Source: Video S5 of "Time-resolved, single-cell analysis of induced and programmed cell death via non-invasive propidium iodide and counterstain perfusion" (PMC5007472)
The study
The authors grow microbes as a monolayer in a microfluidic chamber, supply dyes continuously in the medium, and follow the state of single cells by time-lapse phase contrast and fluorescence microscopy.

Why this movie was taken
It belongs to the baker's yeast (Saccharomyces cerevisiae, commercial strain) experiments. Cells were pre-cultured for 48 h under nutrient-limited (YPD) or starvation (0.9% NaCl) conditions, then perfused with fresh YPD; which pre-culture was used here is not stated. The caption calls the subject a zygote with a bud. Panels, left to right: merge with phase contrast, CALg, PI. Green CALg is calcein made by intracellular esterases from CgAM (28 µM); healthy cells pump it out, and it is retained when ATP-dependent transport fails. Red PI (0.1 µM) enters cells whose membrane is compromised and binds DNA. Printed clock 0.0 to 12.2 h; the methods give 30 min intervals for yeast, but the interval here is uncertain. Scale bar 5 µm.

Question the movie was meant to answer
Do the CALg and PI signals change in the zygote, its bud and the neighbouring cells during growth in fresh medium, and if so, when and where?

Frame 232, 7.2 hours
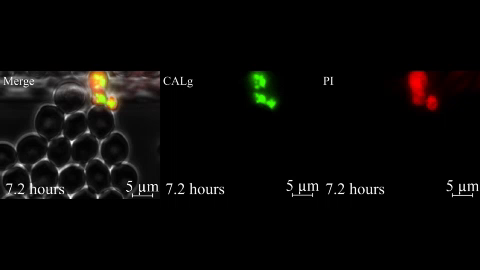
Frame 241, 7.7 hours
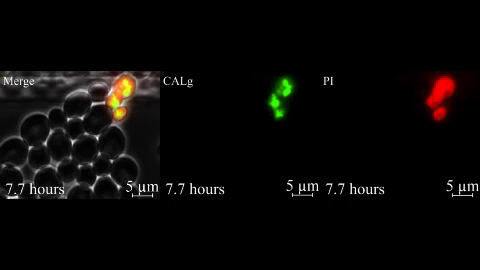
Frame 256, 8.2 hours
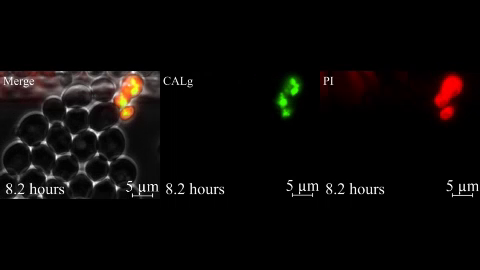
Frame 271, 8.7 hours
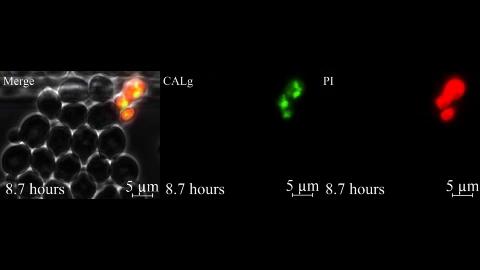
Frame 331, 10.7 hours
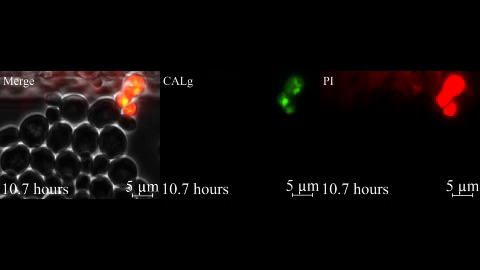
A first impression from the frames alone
Growth pause, still edge material, lost PI haze and CALg fading coincide, as a supply interruption could cause. Seen: from 8.7 to 9.7 h the cells hardly change, the edge material nearly stands still and the edge PI haze is absent or very weak, while CALg in the corpse fades. By 10.2 to 10.7 h growth, new edge material and PI haze are back together. Total CALg then stops falling and the middle lobe brightens slightly. Inference: a flow stop would cut both nutrients and CgAM. If esterases in the corpse still made calcein against a slow leak, CALg would fall without substrate and steady when supply returned. CALg would then partly report dye delivery and residual esterase activity hours after PI entry. Closely spaced frames would explain the stillness, but the fading would then need bleaching or another rapid cause.

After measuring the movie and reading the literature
Two yeast colonies stopped growing together
Two of two testable yeast colonies from the calcein movies stopped growing at about the same clock time and one restarted an hour later, which fits a temporary fault in medium supply, but the supply was never recorded and the fading of green dye in a dead cell at that time is not shown to be caused by it.

What could not be tested comes first: there is no pump log, acquisition time stamp or dye-withdrawal experiment, so neither the supply nor its effect on calcein was measured.

The observation itself is sound. The movie holds 26 images, each shown for about 15 frames. The clone moves 5-7 pixels per interval from 5.7 to 8.2 h, except 2.3 for the image change at 5.2-5.7 h, slows to 2.2 at 8.7 h, and then nearly stops (0.36, 0.22) before restarting at 1.3-1.6. A bud facing open chamber looks unchanged at 8.7, 9.2 and 9.7 h and is much larger at 10.2 h. Interior texture changes between these images, so they are not copies. Edge material is also stillest then.

The sister movies add a count. Growth arrest near 8.7 h is present in 2 of 2 testable CgAM colonies, this one and the lower panel of Video S3, and absent in 1 of 1 testable PO-PRO-1 colony, Video S7. Only 1 of 2 clearly restarts. Shared clock offsets in S3-S6 suggest one multi-position run, which would make wrong frame spacing or a temperature fault unlikely. A supply fault in the CgAM line is my best reading, at about 50%. Local exhaustion or crowding remains possible, and three colonies are few. Yeast overgrowth is known to obstruct such chips (PMC11657196).

The calcein claim is weak. In the one corpse of this movie, 3 of 3 lobes fall from 8.2 to 9.7 h and level off when growth returns, as a balance of supply and leakage would predict. Against it, fading had begun before the pause and took its largest step at 8.2-8.7 h. In the only other testable corpse, in S3, most fading came before the arrest, little during its first hour, and the signal later rose while growth stayed stopped. The S4 cell brightens strongly after 12.3 h, so lasting dye loss along the line is not supported. PI keeps spreading in the corpse through the pause, and PI haze is low also at 7.7 h during growth. Ordinary leakage is more likely.

The source passages read describe constant perfusion and do not mention the arrest. Fig. S9, viewed, stops before it. Fig. S6 was read only as a caption. The nearest study, PMC4625966, cut nutrients but kept dye in living bacteria. What is left is a technical caution about the late parts of Videos S3 and S5, not a biological finding.

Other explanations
CAUSE OF THE ARREST. Nutrient exhaustion or waste in dense chambers without flow failure, about 20%. For: S3 never recovers. Against: S5 restarts, S7 (also crowded) grows on. Hard to separate from a partial clog. Crowding or jamming, about 12%. Against: a bud facing open space also pauses. Closely spaced frames, about 8%. Against: S7 moves normally at those clock times, S3 stays still for 5 h, texture changes. Temperature or other common fault, about 5%. Against: S7 continues, if same run. Coincidence of two independent arrests, about 5%: only two colonies.
CAUSE OF THE CALg FADING. Ordinary leakage, about 50%. For: starts early; steps of -25, -17, -11% resemble a decaying curve. Against: +3% at 10.2 and 10.7 h. Focus, overlap or PI absorbing calcein light, about 25%. For: the corpse shifts at restart and PI rises as CALg falls. Bleaching, about 5%. Against: under 0.2% per snapshot reported for violet calcein in bacteria (PMC4625966), another dye; a constant dose would not pause. Supply dependence takes the remaining 15-20%.

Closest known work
PMC4625966 (opened), same group and pump rate: living C. glutamicum with violet calcein-AM while carbon or iron was cut and restored. Same: growth falls and recovers, calcein is followed. Different: planned nutrient removal with dye kept, bacteria, calcein rises in famine. It also stopped perfusion until calcein was constant, for a bleaching test.
PMC11657196 (opened): yeast clumps clog chips, disrupt flow and nutrient supply and end experiments. Same: the proposed cause. Different: no dye, no restart measured.
PMC5007472 (opened): source paper, does not mention the arrest in the passages read.
Left as new: only that the late parts of these two movies contain a common, unreported growth arrest. Other hits were seen as abstracts only.

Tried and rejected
PI haze as a supply gauge: rejected; it is also low at 7.7 h during growth and at 11.2-12.2 h. Second slow-down as a repeat of the coupling: rejected; loss then is concentrated in the middle lobe, the top lobe losing 4-9% per step. S3 corpse (local window): 3,528 at 7.7 h, 2,700, 2,261 at 8.7 h, 2,106 at 9.7 h, 2,751 at 13.7 h. A constant 930 or so is present from 3.7 h and is probably label, so the 8.7-9.7 h loss is 7% raw or about 12% net; most loss came before the arrest and the signal rose during it. The window below it rises from 280 to 1,824 in the same period. S4 aged cell: CALg sum rises to about 74k at 8.3-8.8 h, stays at 61-79k to 12.3 h, then reaches 341k at 13.8 h after PI entry; the plateau fits lost supply but focus and vacuole shape change, and the late rise speaks against lasting dye loss. S4 lower panel freezes at a 7.2 h clock. S3 whole-panel sums include label and were not used. A lobe script failed and was replaced. Repeated-image explanation rejected.

